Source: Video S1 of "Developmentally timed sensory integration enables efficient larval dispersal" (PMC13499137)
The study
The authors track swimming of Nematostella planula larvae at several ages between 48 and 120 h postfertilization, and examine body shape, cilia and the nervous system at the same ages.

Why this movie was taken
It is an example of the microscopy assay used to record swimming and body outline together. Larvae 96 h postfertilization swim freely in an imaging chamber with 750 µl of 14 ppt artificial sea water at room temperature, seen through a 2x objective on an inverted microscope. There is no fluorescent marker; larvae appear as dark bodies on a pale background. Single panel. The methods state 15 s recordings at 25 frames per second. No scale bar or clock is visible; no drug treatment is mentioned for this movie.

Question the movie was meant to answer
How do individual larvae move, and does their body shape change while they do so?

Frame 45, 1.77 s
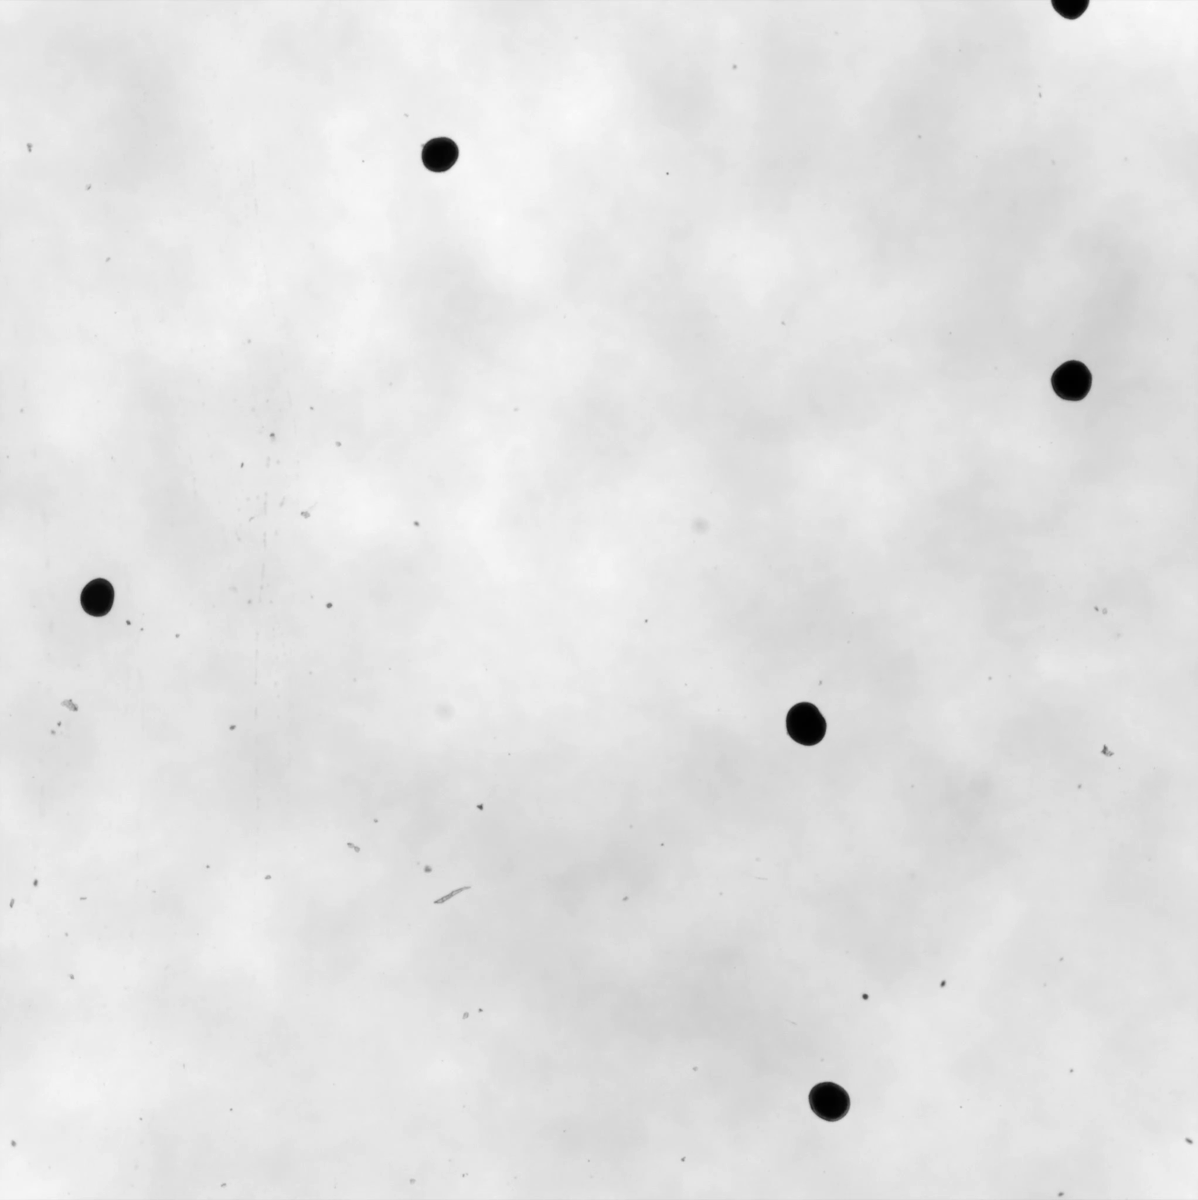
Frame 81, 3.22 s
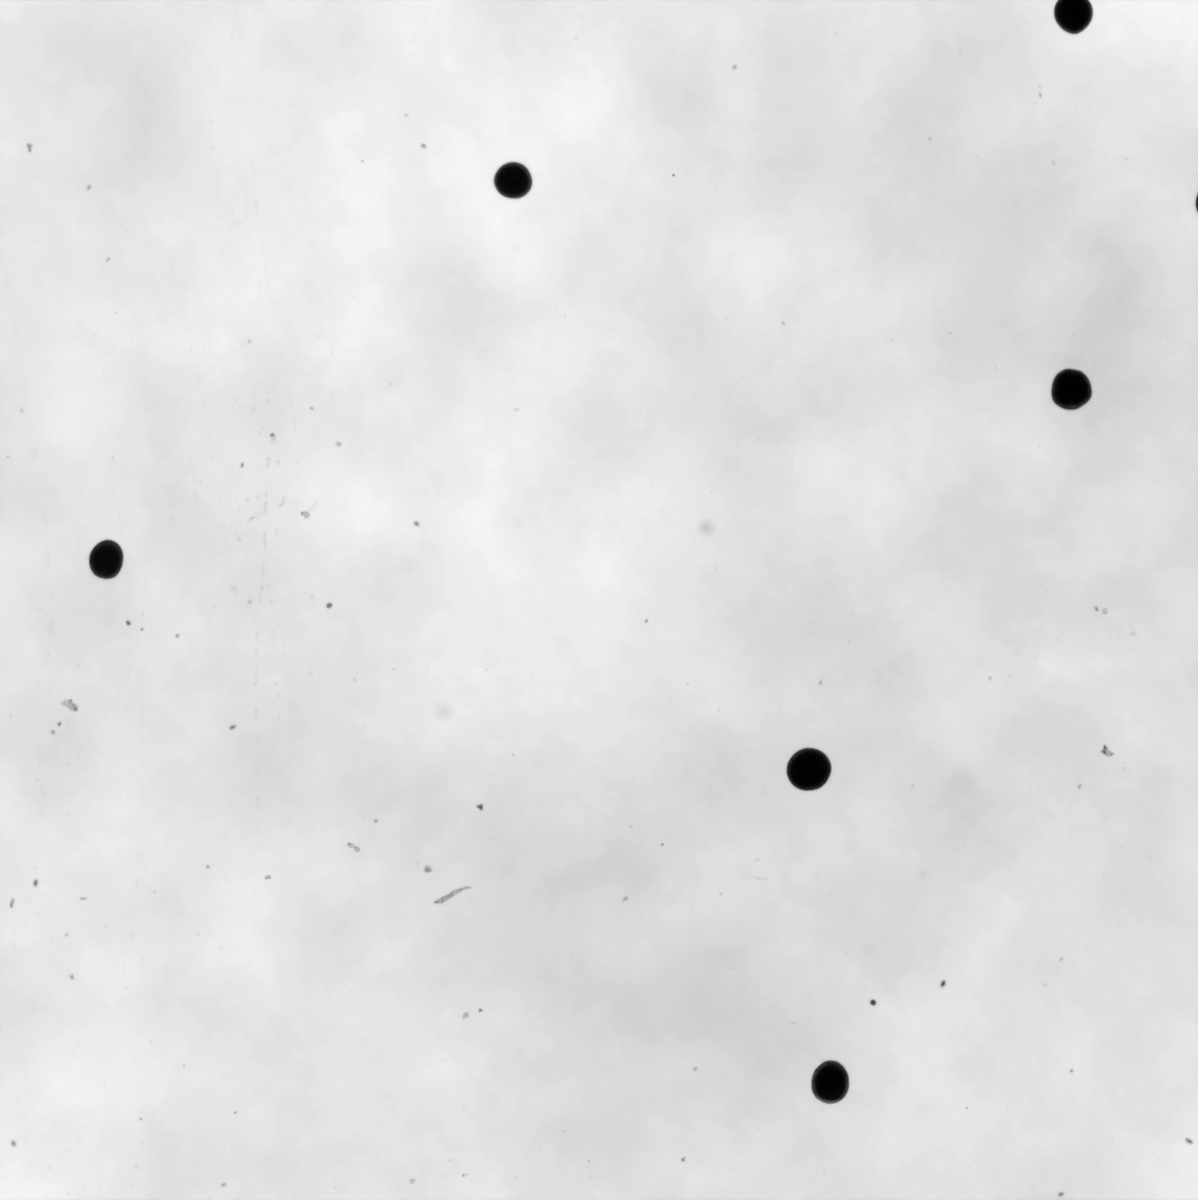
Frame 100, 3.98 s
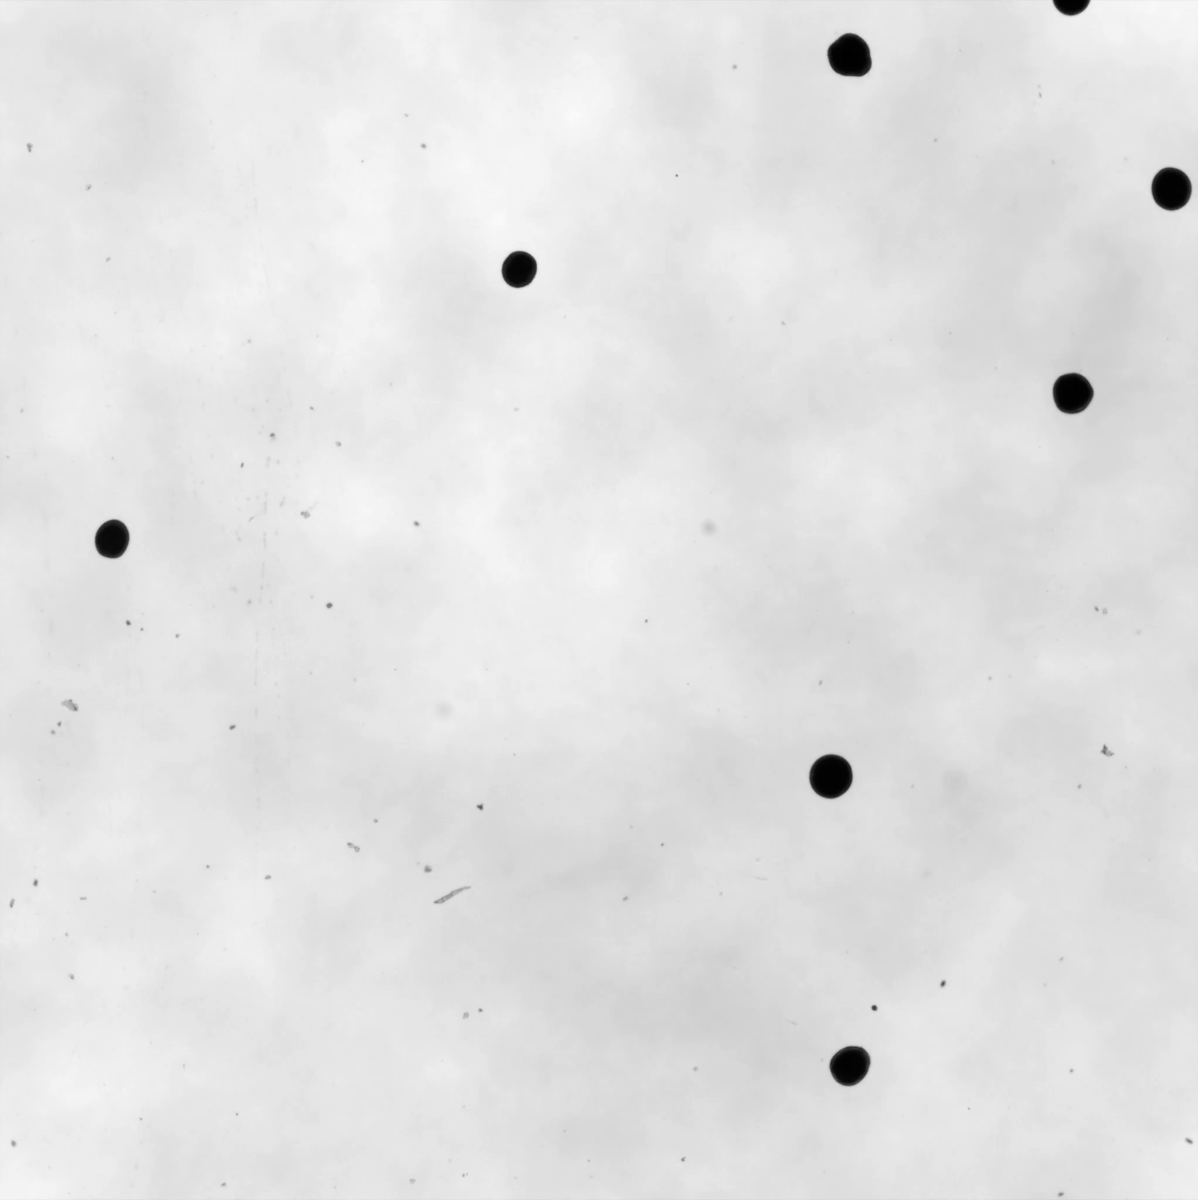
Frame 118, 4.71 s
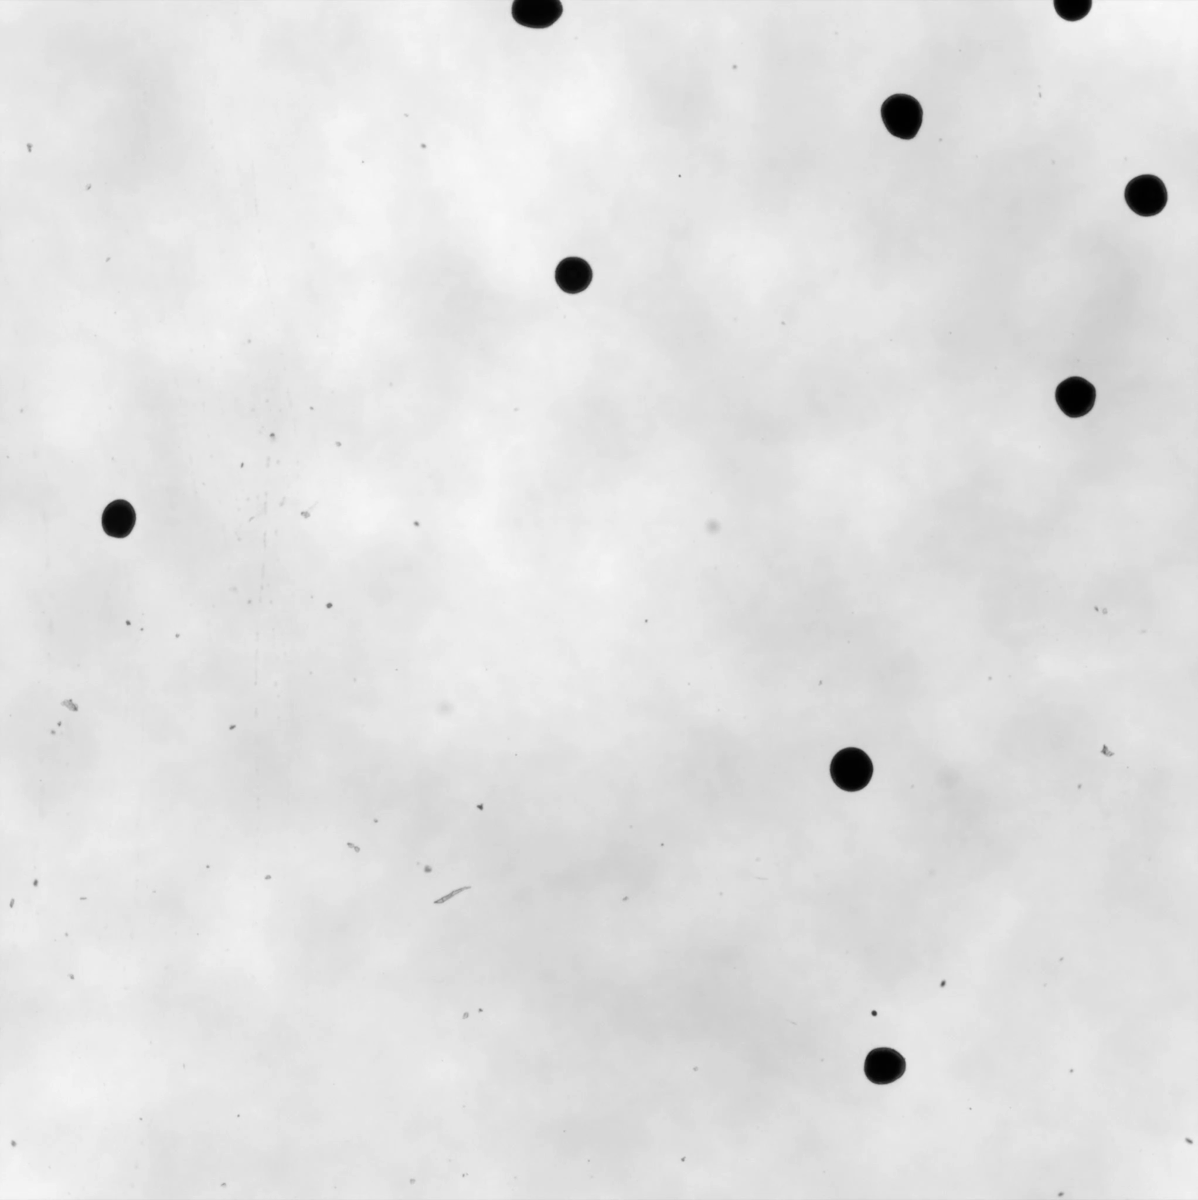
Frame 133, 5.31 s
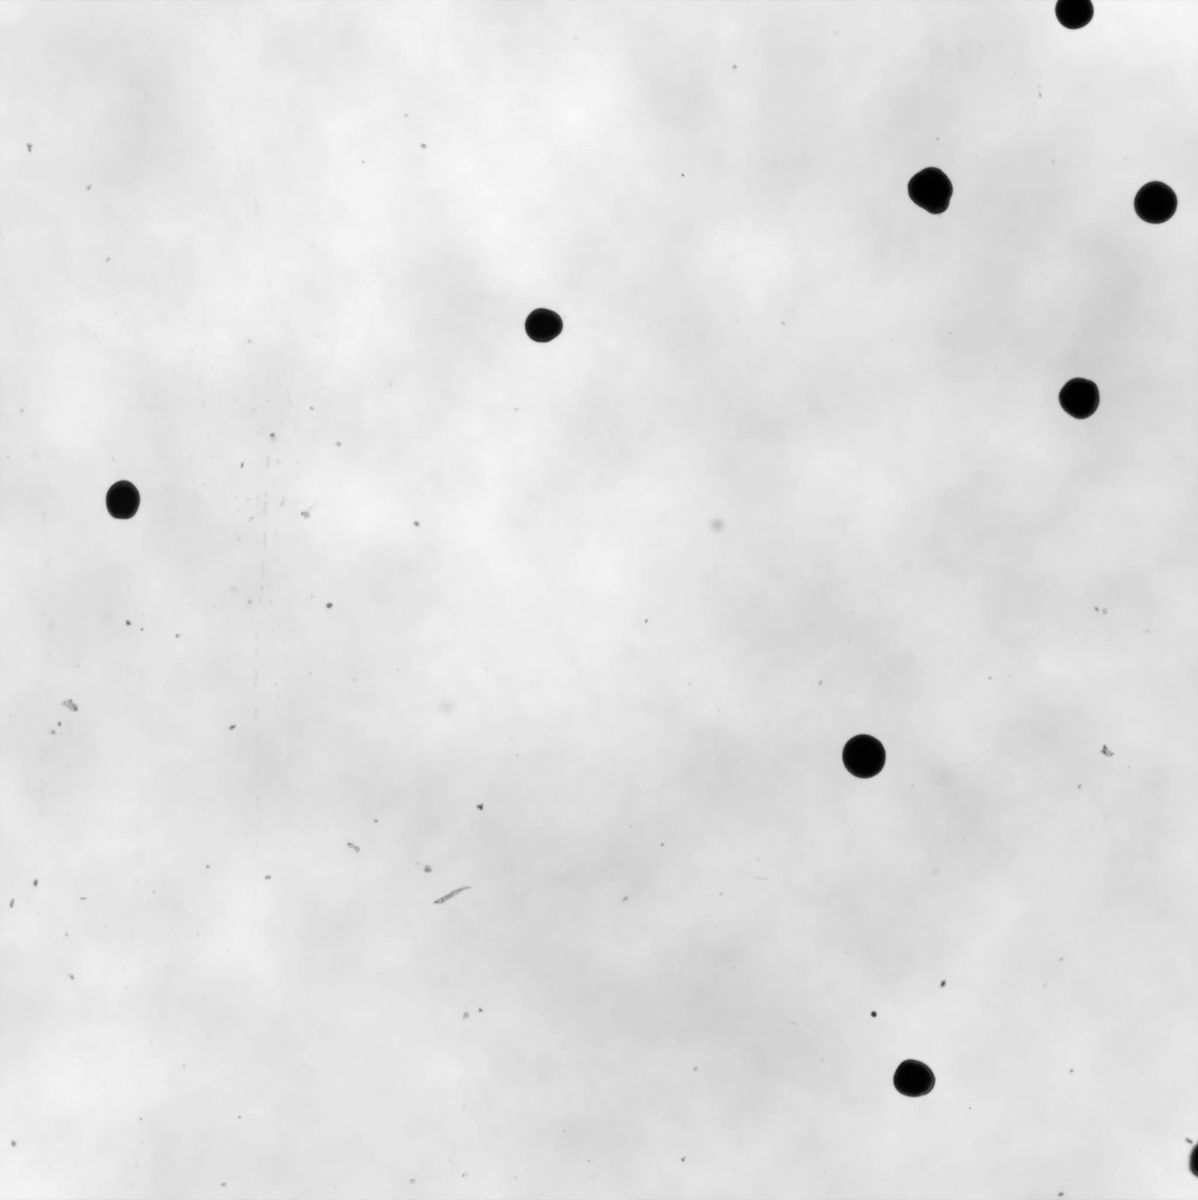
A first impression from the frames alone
The axis of the fastest larva's looping path curves steadily, opposite to the loops themselves. Seen: joining its successive near-stops (about 1.1, 2.9, 4.6, 6.4, 8.0, 9.6, 11.2, 12.9 and the slow phase near 14.6 s) gives one smooth arc. Net progress swings through roughly 150 degrees clockwise as displayed while each loop turns counterclockwise, and the advance per cycle falls from about three to about two body diameters. The notes describe loops but not this slow curve. Inference: the larva may be steering its helix by a small once-per-turn asymmetry in ciliary thrust, as helical swimmers can do, or a second slow rotation or a nearby surface may bend the path. Loss of advance could also mean the axis tilts out of the plane.

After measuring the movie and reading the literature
One larva's looping path slowly bends backwards
In one sea-anemone larva, the only one of 14 tracked path pieces with many loops, the chain of loops bends clockwise by about 10-30 degrees per loop while the loops themselves turn counterclockwise; why it does so is untested.

This rests on one larva: of 14 tracked path pieces, one has more than two loops, and no independent movie exists to test repetition. Depth, distance to a surface, light response and ciliary beat could not be tested, so the cause is open.

What is seen is clear. Between eight near-stops the larva's net direction turns clockwise in 6 of 6 steps, 141 degrees in total, while its own heading winds counterclockwise about seven times. Advance per loop falls, unevenly, from about three to about two body diameters. A slowly turning axis explains 96.5% of velocity variance between 0.5 and 13.4 s, a straight one 79.5%. The bend is not perfectly steady: steps are 12 to 30 degrees, between speed maxima one of six steps reverses, and after 12.9 s the rhythm breaks up. The larva is not the fastest; two others average 136-137 px/s against 92.

From cycle to cycle the body outline recurs, rotated by 8 to 27 degrees clockwise, close to the rotation of the path (r = 0.94, six pairs). The two measures share cycle boundaries, so they are not fully independent. Drifting specks move at about 3 px/s, so uniform flow is not the cause; few lie near the path.

The larva looks nearly end-on and stays fairly sharp. I infer that it swims almost upright, perhaps against a surface, where repeating the same spin-and-tilt cycle would add the same small rotation each time and need no steering. A toy swimmer can be tuned to do this, but simple wall drag would bend it the other way. Other measurements do not fit neatly: sharpness varies slightly once per cycle, the outline is larger at the stops, and frame-to-frame outline rotation is less than one turn per cycle. I give a surface effect about 50%, with intrinsic superhelical swimming and steering about 20% each.

The source paper draws this track in Video S2 and plots looped, sometimes curved chains in Figure S4e, with and without magnesium block, but passages read do not analyse the axis. Its main figures could not be opened. Bent helix axes are known from superhelix theory and from steering sperm. What remains new is a measured bend, opposite to the loops and matched by the outline, in a single anemone larva.

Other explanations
1. Intrinsic superhelix from periodic ciliary drive, no surface needed (about 20%). For: said to be general at low Reynolds number (PMC7617974). Against: only the sharp focus and end-on look, neither calibrated. 2. Once-per-turn steering (about 20%). For: shown in sperm (PMC4557273). Against: in one toy setting the axis turned then settled while net speed rose; only one forcing phase, two signs, were tried, so this is weak. No lateral light is described for the assay. Not excluded. 3. Rotating flow (about 5%). Against: 18 moving features, median 3.2, maximum 11 px/s, mostly drifting right, against 40-57 px/s net motion. Limits: few specks lie near the path, their depth is unknown, and some of the 18 belong to larva 8. Larvae 8 and 9 rotate counterclockwise but may drive that themselves, so they are not flow probes. 4. Axis tilting out of plane, making the projected turn look large (about 5% alone). Loop ellipse ratio goes 0.69, 0.62, 0.64, 0.73, 0.73: suggestive for the late loss of advance only. 5. Tracking artefact (<1%): no gaps; same path drawn in Video S2.

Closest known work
Nearest: PMC13499137, the source (opened): same track drawn and similar loop chains plotted; what is left is the measured bend, its sense relative to the loops, and the matching outline rotation, in one larva. PMC7617974 (opened): states superhelices are general solutions of low-Re swimming with periodic deformation; model of Chlamydomonas, no animal larva. PMC4557273 (opened): sea urchin sperm smoothly bend the helix axis in a chemical gradient, tracked in 3D, and 2D 'drifting circles' are mentioned; here no gradient or 3D. PMC8187229 (opened): simulated multiciliated swimmers spin and swim in helices; no bent axis in passages read. PMC11019245 (opened): Nematostella larvae swim with a spiral motion, often switch direction and swim at the cuvette bottom; no axis bend in passages read. PMC3794946 (opened) and PMC6284593 (opened): ciliates trapped at, or sliding on, surfaces.

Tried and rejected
Straight-axis model. Uniform flow. Righting torque toy: the axis did not turn steadily and the loops' advance died away. Larva 6 as a repeat: heading maxima -51, -70, -65 at about 1.7 s intervals, but the turning fit took a 3.48 s period and improved rms only from 20 to 17 px/s, so not counted; larva 5 had too few cycles and a degenerate fit. Claim that the body makes nearly one full turn per cycle: withdrawn, since frame-to-frame outline rotation gives less. Long-axis lean as an orientation measure: ambiguous by 180 deg. Outline comparison across more than a few cycles: ambiguous. Video S2 as a replicate: same recording. Searches on helical klinotaxis, planula circling and larvae spinning at surfaces gave nothing closer.

